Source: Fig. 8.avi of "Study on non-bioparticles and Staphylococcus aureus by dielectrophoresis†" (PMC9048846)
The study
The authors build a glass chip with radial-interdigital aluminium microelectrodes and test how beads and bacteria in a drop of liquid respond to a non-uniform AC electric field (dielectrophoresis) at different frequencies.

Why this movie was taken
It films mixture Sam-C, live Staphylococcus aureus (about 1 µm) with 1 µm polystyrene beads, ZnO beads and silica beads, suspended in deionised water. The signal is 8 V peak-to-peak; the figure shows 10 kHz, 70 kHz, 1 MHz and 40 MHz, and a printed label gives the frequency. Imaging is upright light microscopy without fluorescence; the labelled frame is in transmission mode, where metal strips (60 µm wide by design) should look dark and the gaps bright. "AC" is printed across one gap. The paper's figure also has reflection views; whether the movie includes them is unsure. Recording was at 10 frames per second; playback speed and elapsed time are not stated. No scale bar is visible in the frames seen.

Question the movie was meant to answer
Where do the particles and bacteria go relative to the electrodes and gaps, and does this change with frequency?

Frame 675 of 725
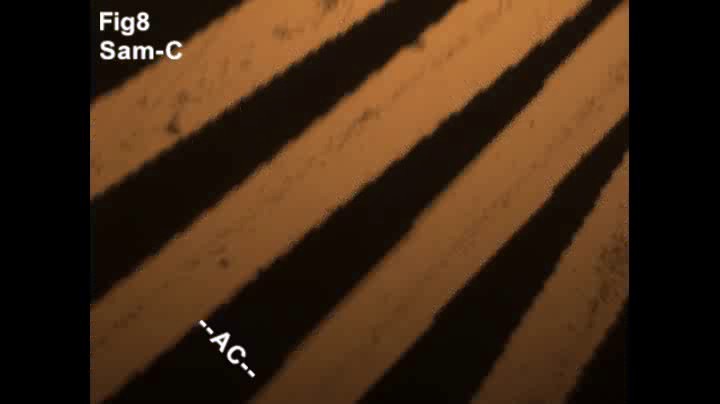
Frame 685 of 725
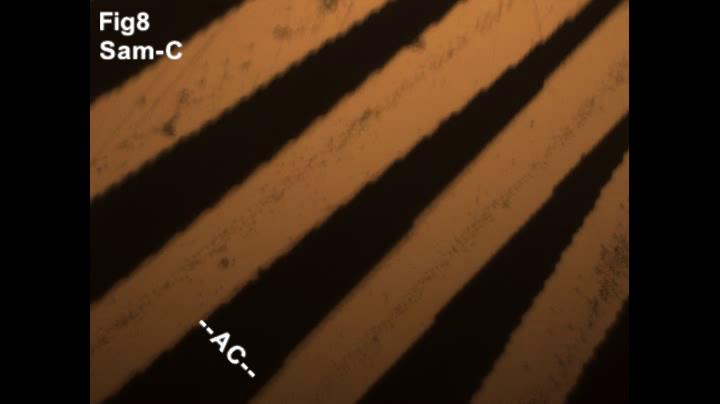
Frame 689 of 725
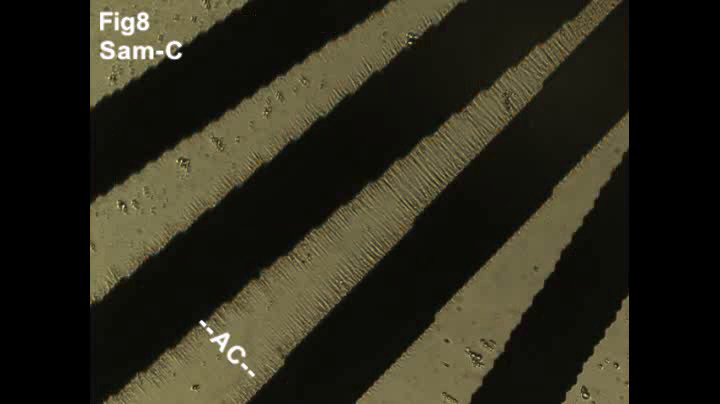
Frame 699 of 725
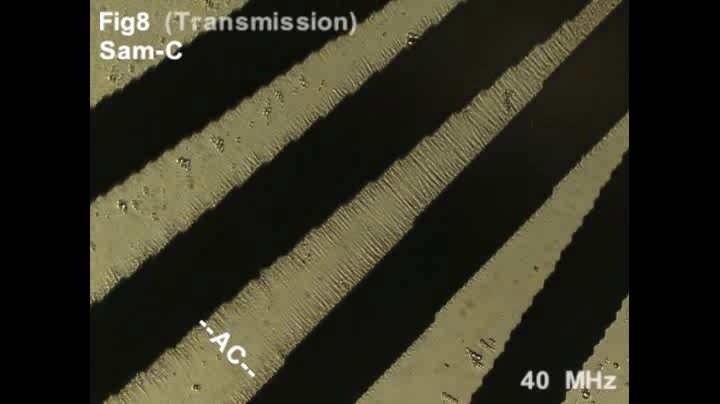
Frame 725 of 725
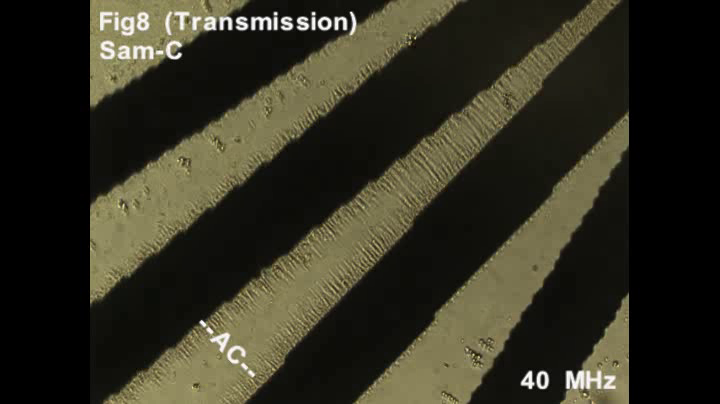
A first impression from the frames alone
Fine particles stay held at the electrode edges under the 40 MHz label. The frames show the fine chains still attached while 40 MHz is printed. Established theory says surface-charge polarisation of 1 µm polystyrene or silica should be lost at such frequencies. An intact, ion-rich bacterial cytoplasm can still polarise more than water. I infer that chain persistence could act as a label-free viability readout for S. aureus inside a bead mixture, and that the chains are rich in live cells. The chains formed earlier in what appears to be the same run, so adhesion or leftover structure could explain persistence. Conductive ZnO beads are a further alternative.

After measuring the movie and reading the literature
Live bacteria chains persist at 40 MHz
In one movie of one drop, fine particle chains, most likely of live staphylococci, stay in the electrode gap under a 40 MHz label, and the paper already shows this and the live-versus-dead contrast that best explains it.

The missing tests come first. Nothing in this movie identifies the particles in the chains, no field-off step is recorded, and no bead-only movie reaches 40 MHz. The claim that the chains are live cells is an inference, from one mixture movie, one live-only movie and one dead-cell movie.

The observation stands. In 1 of 1 movie of live Staphylococcus aureus mixed with beads, fine chains remain on the electrode edges while 40 MHz is printed. Chain contrast in the powered gap rises from 0.026 at the start to 0.085 in the last frames, with a neighbouring gap at 0.02-0.03. The chains were carried over from before (r 0.735 across the cut). Part of the jump at frame 689 is only a darker picture; a rise after frame 709 is real in unnormalised values. The pattern also changes then, not when the label appears, so the true moment of the switch is uncertain. Such changes occur at other times too, so they are not evidence of a 40 MHz effect.

The other movies supply the biology. Live cells alone make the same chains and keep the edge ones at 40 MHz. Heat-killed cells lose theirs at the 10 MHz label and keep only sparse remnants. This fits intact cells polarising through their interior. Three measurements pull the other way: live-only inner chains shrink at high frequency, the paper's measured upper crossover is itself about 40 MHz, and live-only chains are almost static at 40 MHz, as stuck cells would be. ZnO beads, modelled as attracted up to about 100 MHz, may also be in the chains. I put held live cells at about 75%.

The paper already has it. Figure 8A(d) is this view. Figure 9 and section 4.4.2 report that most live cells stay in the gap at 40 MHz and dead cells do not, and Figure 10 proposes live/dead sorting. Using it as a viability readout inside a bead mixture was not tested, because no dead cells were mixed with beads. Beyond this paper, the closest I opened, on Legionella, finds living and dead cells both attracted from 0.5 to 30 MHz, so the readout may not hold for other bacteria.

One mismatch is left: the text says cells were released from the gap at 40 MHz, but the movie shows no net loss. The clip is short and its duration unknown, so this is weak. The finding is ordinary for this paper and scores low.

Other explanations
1. Adhesion or leftover structure as main cause, about 15%. For: chains inherited across the cut, live-only chains nearly static at 40 MHz, no field-off record. Against: chain pattern in the mixture changes after frame 709; dead-cell chains clear at 10 MHz, though dead and live cells may stick differently and that clearance falls at an apparent jump in the record.
2. ZnO as a substantial part of the chains, about 15% (may coexist with cells). For: modelled Re[K] about 1 up to about 100 MHz. Against: ZnO is labelled as dark edge clumps in Figs 7B and 8; 1 of 1 cell-only live movie makes fine chains without it. Untested in transmission alone.
3. Polystyrene or silica as main cause, below 5%. Chaining does not depend on the sign of the force, but negative force would push beads off the edges; Fig 8 labels coarse clumps in the neighbouring gap as silica or PS.
4. Label timing. The change after about 709 may be when the frequency really switched, or a refocus; then frames 689-709 would not show 40 MHz at all. I cannot tell (about 25% that only the last ~15 frames are at 40 MHz). Presence of chains at 725 would still stand.

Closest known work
PMC9048846 (opened): the source. Same chains, frequency, live/dead contrast and explanation; differs only in describing release at 40 MHz in the mixture.
PMC12310904 (opened by passages): the nearest other paper. Living and dead Legionella both show positive DEP at 0.5-30 MHz at 10 Vpp, and inactivated cells respond at all tested frequencies in demineralised water at 20 Vpp. Same question; different species, electrodes and flow; it speaks against a general viability readout.
PMC6175930 (not opened, abstract): AC capture of E. coli against 1 µm polystyrene beads.
PMC8001765, PMC7281093 (not opened): live/dead yeast by DEP.
Left as new: nothing beyond the small mismatch between text and movie about release.

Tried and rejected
General focus or brightness as the cause of the chains' presence: rejected by flat neighbouring gaps; but brightness does account for much of the contrast rise at 689. Chain rearrangement as a sign specific to 40 MHz: rejected, since low correlations also occur elsewhere (Sam-C 521-553: 0.48; live 701-733: 0.31; dead 901-933: 0.02). Formation at 40 MHz: not shown. Bead-only control at 40 MHz: none. Speeds: not measured. A check stopped on a reflection frame and was redone as a check. Five literature searches found no closer S. aureus and bead result.

